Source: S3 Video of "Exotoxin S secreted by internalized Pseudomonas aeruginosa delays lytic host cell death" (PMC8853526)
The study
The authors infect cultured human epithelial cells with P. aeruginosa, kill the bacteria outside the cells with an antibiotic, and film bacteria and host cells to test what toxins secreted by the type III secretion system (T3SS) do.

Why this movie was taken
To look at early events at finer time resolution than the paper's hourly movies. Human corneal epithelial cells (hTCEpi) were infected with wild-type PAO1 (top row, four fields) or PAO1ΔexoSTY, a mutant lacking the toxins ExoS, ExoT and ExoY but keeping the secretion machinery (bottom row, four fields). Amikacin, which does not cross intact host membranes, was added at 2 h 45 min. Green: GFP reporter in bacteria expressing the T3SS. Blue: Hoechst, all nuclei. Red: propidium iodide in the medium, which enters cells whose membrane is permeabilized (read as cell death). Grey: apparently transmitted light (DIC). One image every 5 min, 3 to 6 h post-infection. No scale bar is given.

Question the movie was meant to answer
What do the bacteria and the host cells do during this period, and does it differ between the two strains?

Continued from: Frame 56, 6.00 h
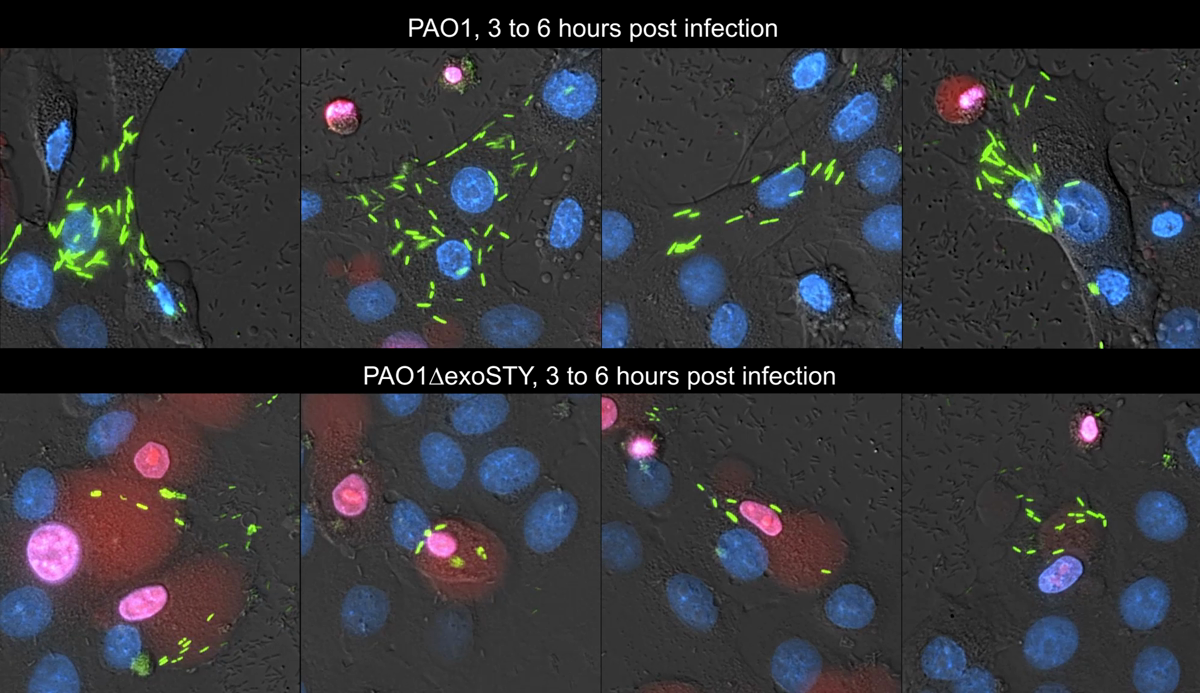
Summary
Human corneal epithelial cells become a sheltered niche for *P. aeruginosa* as long as the cell survives with its membrane excluding amikacin. At 3.00 h a few T3SS-expressing rods lie within cell-covered areas. By 3.76 h these rods have increased in both strains, so early growth does not need ExoS, ExoT or ExoY. From then on, the fate of the host cell sets the course. Mutant-infected cells lyse one after another (about 3.55 to 3.65, 4.31, 4.58 to 4.91 and 5.95 h). Their nuclei shrink by a fifth to over a third just before or as propidium enters, and balloons swell unstained and then fill with dye. Nearby rods stop increasing and moving, usually some 15 to 25 minutes after the leak, perhaps because amikacin enters. PAO1-exposed cells more often bleb, retract or wrinkle their nuclei while excluding propidium. PAO1 rods multiply and rearrange inside intact cells, exceeding 30 in one area by 5.40 h; elsewhere rods gather beside a nucleus and then spread around it by 6.00 h. The toxins probably delay lysis and so prolong the niche, perhaps by blocking a lytic death response.

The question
Both strains increase inside cells, through division and reporter switch-on, and both rearrange while the host stays intact. The host responses differ in frequency rather than kind. Every clearly infected mutant cell we can follow to its nucleus leaks by 6.00 h, including cells with few rods. The heavily occupied PAO1 cells still exclude propidium then, but other PAO1-exposed cells without clear GFP-positive rods leak (a rounded cell from about 3.2 h, an edge cell from about 4.5 h, others at field edges from about 5.6 h). Blebbing is commoner with PAO1, yet one mutant-infected cell blebs without leaking from 5.18 h. The movie answers the descriptive question fairly clearly but the causal one only partly, with four fields per strain. The paper's hourly movie of single-toxin strains points to ExoS: bacteria keeping only ExoS go on expanding like PAO1, whereas those keeping only ExoY stall as host nuclei take up propidium, like the toxin-free mutant.

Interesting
First, rods stop around the time their host leaks, but the link is loose. Some keep moving for about 25 minutes after dye enters, while others slow beside propidium-negative nuclei (from about 3.95 h in one field and 5.3 h in another). Amikacin, collapse of host supplies, or leakage too small for propidium to reveal could each contribute; GFP cannot show death. Removing amikacin after the initial kill, or adding a bacterial viability reporter, would test it.

Second, PAO1-exposed cells without clear GFP-positive rods bleb, and some blebs subside. Earlier toxin injection with partial recovery is plausible, moderately so, but the blebbing mutant-infected cell shows that the toxins are not the only route; T3SS-off bacteria inside could be missed. A constitutive bacterial label, live actin imaging and single-toxin or ExoS catalytic mutants would separate these.

Third, nuclei shrink as mutant-infected cells lyse, and one cell lyses without clear GFP-positive rods. This hints at a regulated death programme, possibly triggered by unseen bacteria or neighbours. In other work, deleting caspase-4 slowed this lysis and restored growth of effector-less bacteria in corneal cells (PMC10597407), so it is the leading candidate; this movie does not report it. Shrinkage without leakage in blebbing PAO1-exposed cells suggests that they may stall before rupture. Caspase-4 or gasdermin D knockouts filmed at this time resolution, with all bacteria labelled, would test it.

